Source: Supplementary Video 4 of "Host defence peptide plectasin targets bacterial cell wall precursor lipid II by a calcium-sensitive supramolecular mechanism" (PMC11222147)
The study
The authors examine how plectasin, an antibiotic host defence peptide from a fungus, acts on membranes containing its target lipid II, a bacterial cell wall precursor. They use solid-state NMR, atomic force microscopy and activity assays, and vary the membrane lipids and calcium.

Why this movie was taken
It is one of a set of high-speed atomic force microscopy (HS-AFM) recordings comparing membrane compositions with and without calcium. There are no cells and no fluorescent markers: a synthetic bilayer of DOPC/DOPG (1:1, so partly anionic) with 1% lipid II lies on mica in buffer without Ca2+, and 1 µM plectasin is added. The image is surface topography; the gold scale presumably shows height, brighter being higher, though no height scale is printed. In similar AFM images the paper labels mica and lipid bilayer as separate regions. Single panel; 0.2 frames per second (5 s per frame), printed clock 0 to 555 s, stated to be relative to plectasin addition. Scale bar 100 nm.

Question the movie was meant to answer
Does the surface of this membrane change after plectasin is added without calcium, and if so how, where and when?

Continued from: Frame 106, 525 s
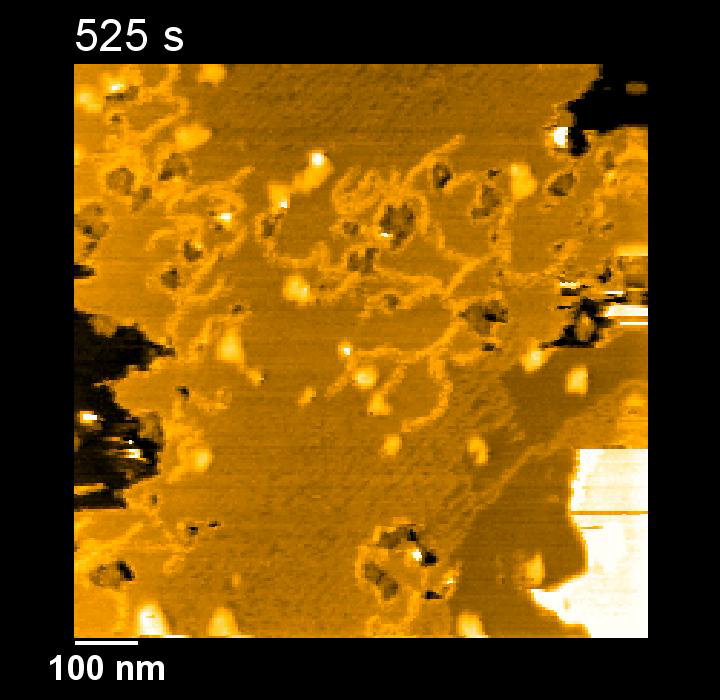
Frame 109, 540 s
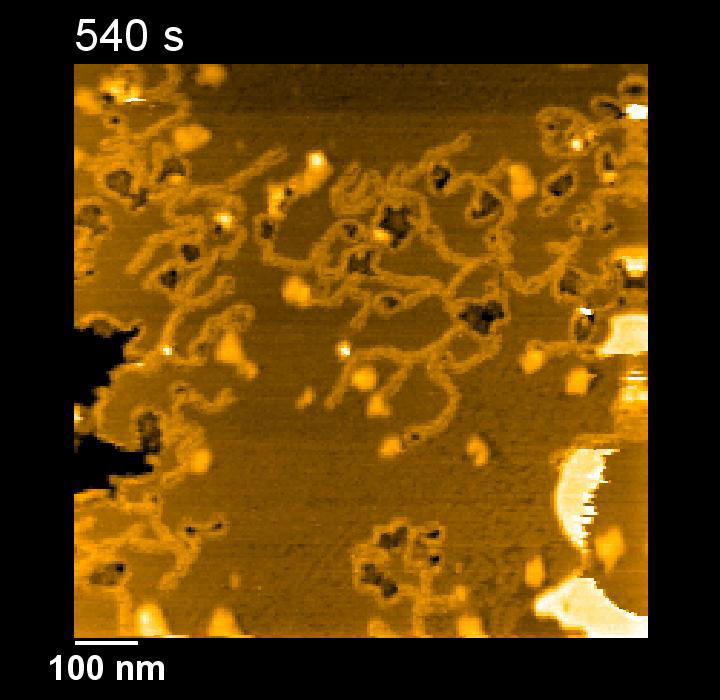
The raised phase has now taken over the remaining sheet, and conversion speeds up at the end. Oblique strands thicken across most of the remaining low bilayer by 530 s, and by 540 s only faint texture marks where it was. This covers well over 100 nm in 15 s, compared with about 1 nm/s before 470 s. Advance from two sides and side-by-side filling between strands could explain the speed, and both fit directional plectasin–lipid II assembly, probably packed with lipid or DOPG-bound peptide. The overall darkening is a contrast shift, not thinning.

The mica-level area in the upper corner shrinks frame by frame and is gone by 540 s, replaced by domain-high sheet with looped seams. Such seams elsewhere mark sheet that spread over mica, which leaves a brief tear possible beside a tracking error; neither is a stable pore. The largest defect loses a roughly 50 nm inlet, and a strand extends about 50 nm over intact domain, so not every strand is a seam. At 540 s much of the lower edge defect, drawn as saturated height until then, reads as domain-high sheet, so it too has probably been filled, its timing hidden by the artefact.

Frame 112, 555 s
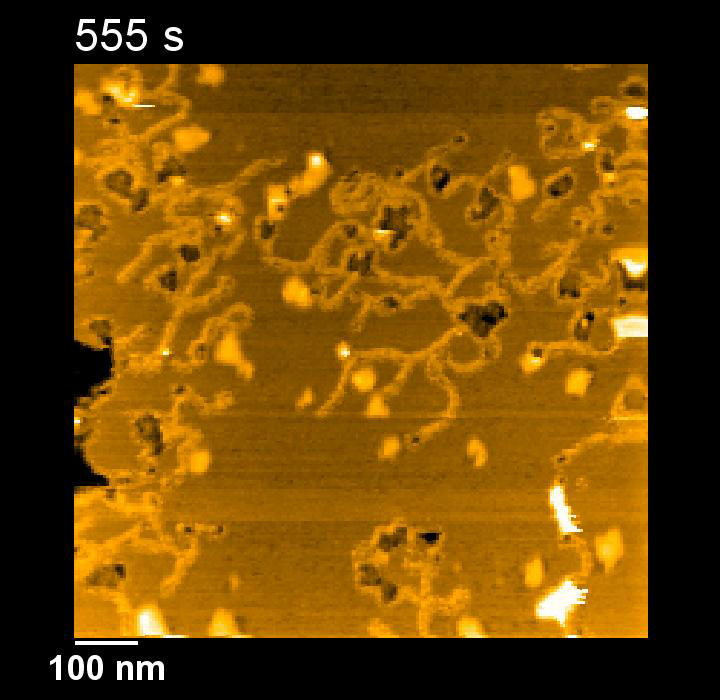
The converted sheet keeps spreading onto mica even though little low bilayer remains to convert. The largest defect shrinks toward the field edge: its lower inlet narrows to a channel by 545 s, its two sides meet by 550 s leaving a small pit, and its margins advance about 40–70 nm in 15 s. A raised seam marks the join, again suggesting rims that touch without fully merging. Plectasin or peptide-bound lipid entering the sheet could supply the area, as could lipid flowing in from outside the field.

The saturated rendering of the lower edge defect shrinks to two remnants, leaving domain-high sheet with a raised strand near the defect's former border. This supports seams between separately formed sheets. The remnants' jagged edges follow scan lines, so they are probably leftover height error rather than material.

The last faint texture of low bilayer has faded, so conversion looks complete within the field. The strand network and pits mostly persist, unlike the early, restless clusters, consistent with a densely packed plectasin–lipid II phase; topography cannot confirm its composition. No new pores open.

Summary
Lipid II, mobile in the fluid bilayer, can present its headgroup to plectasin. Bound complexes probably make weak contacts that eventually stabilise as a dense phase. From 0 to about 220 s, faint low clusters drift, split and rejoin without clear growth; at about 155 s two probably merge and are then held between defect edges. From about 235–290 s they spread into meshes, and net growth is likely by 350 s. By 425 s a raised domain meets low bilayer at a sharp front, which slows from about 2 nm/s to about 1 nm/s by 470 s. The last low bilayer converts rapidly between about 515 and 540 s.

The notched defect first widens slowly, its lower margin retreating tens of nanometres by 290 s. Then sheet spreads over mica, nearly closing the defects and leaving raised seams and strands. The two defects at the field edge are drawn as saturated height from 145–150 s, keep their outlines, and reappear from 495 s and about 540 s as domain-high sheet. They were probably filled too, at times the artefact hides.

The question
Yes, the surface changes markedly without added Ca2+. Weak, mobile patches are already present at 0 s and remain limited at 90 s. By 290 s they form meshes between and below the defects, by 470 s a broad domain faces smooth low bilayer, and by 555 s the raised phase appears to cover the whole visible sheet. Away from the misdrawn edge defects, exposed mica falls from 21–24% of the area to under 2%. No stable pore appears in intact bilayer; a brief drop to mica level at 520–535 s may be a tear or a tracking error.

The movie clearly answers whether, where and when the surface changes. It only partly explains why, because composition is unidentified and tip effects remain possible. In the study's matched recording with Ca2+, a raised phase also appears and sheet also spreads over mica, but as smooth, compact domains growing inward from the bilayer edge, without mobile meshes or strands. Calcium is therefore not needed for the raised phase; it probably makes it more ordered. Later work on a plectasin variant describes plectasin in the same way, with large assemblies without calcium and greater molecular order with it (PMC13139365).

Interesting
First, a lag of several minutes followed by a sharp front resembles nucleation and growth of a dense phase. I am fairly confident about the kinetics, less about the composition. The study's faster close-up without Ca2+ shows fibril-like meshes reshaping within seconds, so the early restlessness is not only slow scanning. A recording on DOPC with lipid II and no Ca2+ also shows raised domains at edges, so DOPG is not strictly required. Varying lipid II and plectasin, omitting each, and imaging labelled versions of both would test the composition.

Second, the sheet expands onto mica mainly after the raised phase reaches its edges. Inserted peptide could enlarge the membrane or lower its edge tension, a possible source of stress in bacteria. The association is strong, but the cause is uncertain because lipid could flow in from outside the field. Larger fields and area measurements on giant vesicles would help.

Third, raised strands mark former defect borders, and others grow across intact domain. Peptide-coated rims may resist fusion, while some strands may be ordered assemblies or folded lipid. Confidence is moderate for seams and low for ordered assemblies. Higher-resolution height profiles, force mapping and plectasin variants defective in self-assembly could distinguish them.

